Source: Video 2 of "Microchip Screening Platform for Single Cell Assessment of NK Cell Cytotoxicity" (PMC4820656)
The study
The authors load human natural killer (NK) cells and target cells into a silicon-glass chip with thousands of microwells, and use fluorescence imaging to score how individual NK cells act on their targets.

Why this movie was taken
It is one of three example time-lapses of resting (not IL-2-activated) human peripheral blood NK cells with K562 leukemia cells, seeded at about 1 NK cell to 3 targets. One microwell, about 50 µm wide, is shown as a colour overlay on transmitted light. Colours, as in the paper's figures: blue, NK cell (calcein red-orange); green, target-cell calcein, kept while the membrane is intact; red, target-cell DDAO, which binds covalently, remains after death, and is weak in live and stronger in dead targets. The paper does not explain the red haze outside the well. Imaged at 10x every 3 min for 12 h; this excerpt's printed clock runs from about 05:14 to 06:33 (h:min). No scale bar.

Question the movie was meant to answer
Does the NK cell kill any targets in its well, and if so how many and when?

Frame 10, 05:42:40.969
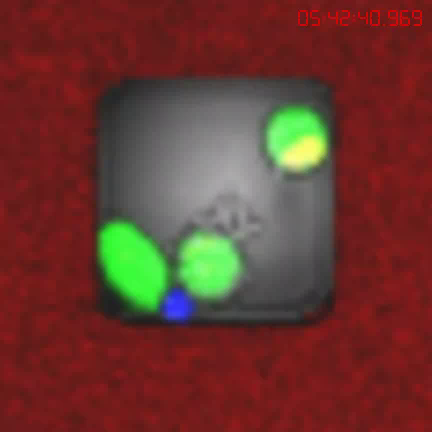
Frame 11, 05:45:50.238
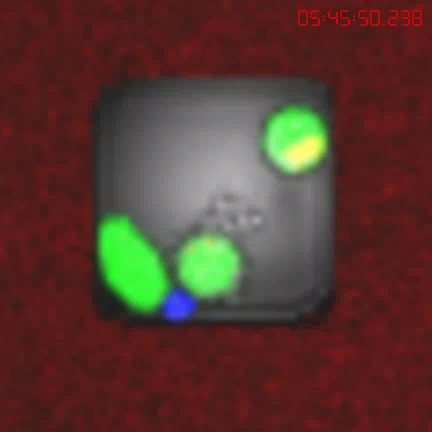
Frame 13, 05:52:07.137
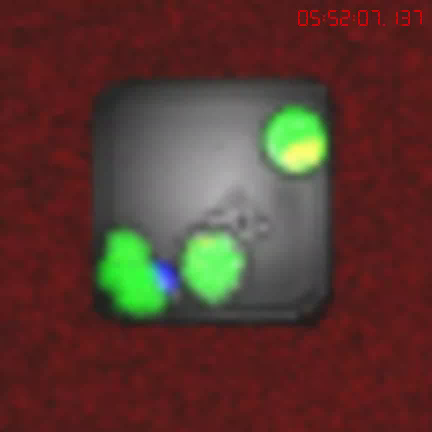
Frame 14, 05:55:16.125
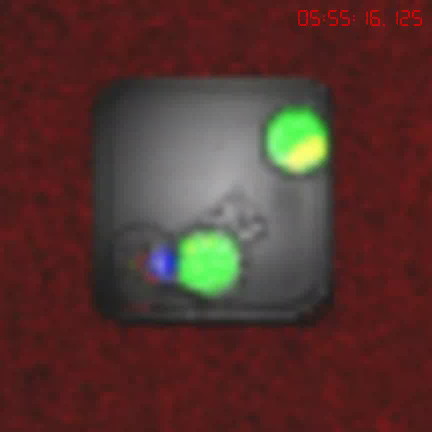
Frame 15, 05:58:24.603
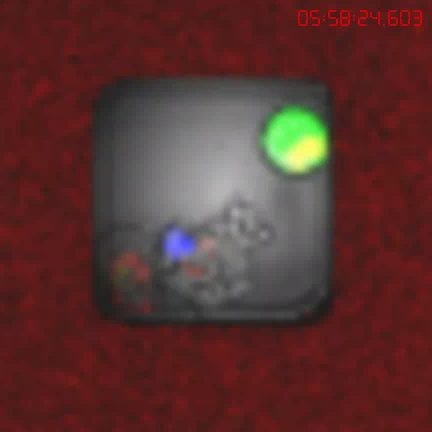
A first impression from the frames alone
One resting NK cell lyses two neighbours in consecutive 3-min intervals after more than 30 min without a lysis. Seen: the NK cell sits in the notch between both targets from frame 1 to 12 with calcein retained in both. The side-wall target then loses calcein between frames 13 and 14 and the middle target between frames 14 and 15, so the losses are less than about 6 min apart. The distant target is untouched. Inference: long quiet co-residence followed by near-synchronous lysis fits two attacks prepared in parallel, one success speeding the next, or collateral damage to the second cell, better than two independent slow hits. At frame 14 the NK cell touches the ghost and the middle target at once. Serial killing is known; what stands out is the pairing in a resting cell and the long silent prelude. With one pair of kills, chance cannot be excluded.

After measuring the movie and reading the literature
Resting killer cell kills two neighbours back-to-back
After at least 35 minutes beside two cancer cells without killing, one unstimulated human natural killer cell moved up between them and both lost their dye within about six minutes, a closely spaced pair of kills like two seen in one other cell in the paper and like bursts already described for these cells.

The decisive test, intervals between kills across many wells with a release reporter, cannot be run on these three excerpts. What follows rests on one pair of kills in one cell, and two pairs in one other.

The observation holds. One resting NK cell lies in a corner beside two K562 targets, with a third far away. Both neighbours keep their calcein to frame 13. The side-wall target loses it between frames 13 and 14 and the middle target between 14 and 15, at most 6.3 min apart, while the distant target does not change. DDAO later rises at both sites, marking true deaths.

Two details change the reading. Contact with the middle target during the wait is not established: the gap is about 2 um in frame 1 and below the likely native resolution from frame 3. And the NK cell does not kill from its resting place. Between frames 12 and 13 it moves about 8 um, at least twice any earlier step, up between the targets, and broadens its contact with the side-wall target. That target is already smaller and dimmer in frame 13, so damage may have begun before the move. In frame 14 the NK cell presses on the still-intact middle target, gone one frame later.

The simplest account is sequential: a slow first commitment, then two quick kills. Movie 3, also a resting cell, partly supports it. Of its 8 scored kills I could date 4, giving intervals of about 6 min, 4 h and 3 min. In the second short pair the last target was reached only just before, so long contact with both is not required. The first short pair, however, followed about an hour beside one of its targets, which fits parallel preparation as well. Other losses in movie 3 are slow. In movie 1 the NK cell was near two targets in 43 of 159 detected frames without a kill, so closeness is not sufficient. Collateral damage is less likely, because the middle target is intact in frame 14, but 3-min sampling cannot exclude it. Nor can chance be excluded in chosen examples. The cause is untested.

The source paper reports two kills here but no intervals, in text, supplement or any of its four figures. The pattern is known in kind: the same group discusses 'burst kinetics' and found no significant speeding of second kills in activated cells, and a study of NK-92MI describes a long trigger then rapid consecutive kills. What is left is one unreported timing example in a resting cell, testable in the authors' 425 kills.

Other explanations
1. Attacks prepared in parallel during the wait, then released close together (about 15%). For: NK cell within about one native pixel of both targets from frame 3; movie 3's first pair also follows a long stay by one of its targets. Against: it shifts position and makes new contacts around the losses; movie 3's second pair lacks long contact with the second target; in movie 1, 43 of 159 detected frames near two targets bring no kill, though that NK cell may simply be non-cytotoxic.

2. Collateral damage: one release kills both (about 12%). For: in frame 14 the NK cell touches both the ghost and the middle target; one release with delayed lysis cannot be excluded at 3 min per frame. Against: the middle target shows no loss in frame 14 (ROI 127, saturated fraction 0.60) and NK contact with it rises before lysis.

3. Chance spacing of two independent kills (about 11%). For: one interval in a chosen example; movie 3 also has a 4 h interval. Against: two kills placed at random in 12 h fall within 3 to 6 min only about 1-2% of the time (my arithmetic; a crude null that ignores contact and selection).

4. Spontaneous or phototoxic death of one target (about 2%). Against: third target intact, both losses near the NK cell, little spontaneous death in the first 6 h.

5. Display or focus artefact (<1%). Against: DDAO rises at both sites and the dead remains persist.

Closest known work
Nearest opened: PMC3945532. Same group, microwells, resting and IL-2-activated human NK cells. It cites 'burst kinetics', NK cells killing faster after initial contact, and a finding that NK cells surrounded by two or more targets kill more often. Consecutive kills: 59% had a faster second hit, n=54, p=0.19, not significant. Differs: that test used activated cells; resting cells made only two kills of HEK293T.

PMC5562680 (opened): NK-92MI on MCF7; states that serial killing needed a long triggering time for the first kill followed by rapid consecutive kills. Essentially the same pattern; differs in cell line, target and timescale.

PMC2980494 (opened): silicon microwells, IL-2-activated NK cells; about 30% of kills show near-instant calcein loss. Explains the all-at-once losses; does not treat pairs.

PMC3631668, cited in PMC5562680, from memory Choi and Mitchison 2013: could not be opened; its burst claim is known to me only through PMC3945532.

PMC1828617 (abstract only): serial hits by IL-2-activated NK cells.

Left as new: only the timing of one pair in a resting cell on K562, with two similar pairs in one other resting cell, unreported in the source paper.

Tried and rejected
Checked for repeated or spliced frames, bleaching and background flicker: none explains the losses. Slow calcein loss in the middle target before lysis: area falls about 14% from frame 1 to 13, but the cores are saturated and focus or shape change would do the same; unresolved, and it would count against a sudden second hit. Dating all 8 kills in movie 3: tried with a green/blue montage of frames 2-206; only 4 losses are abrupt enough, the lower-middle one leaving residual green to about frame 104. A further loss at the bottom is gradual (about frames 100-104), and the upper-right target fades over hours with the NK cell elsewhere. The automatic NK track in movie 3 fails from about frame 28 to 63. ROI dips at frames 16, 24 and 94 recover and are not counted. Movie 1's 43 of 159 is approximate: touching targets merge in the mask, so the count is probably low.

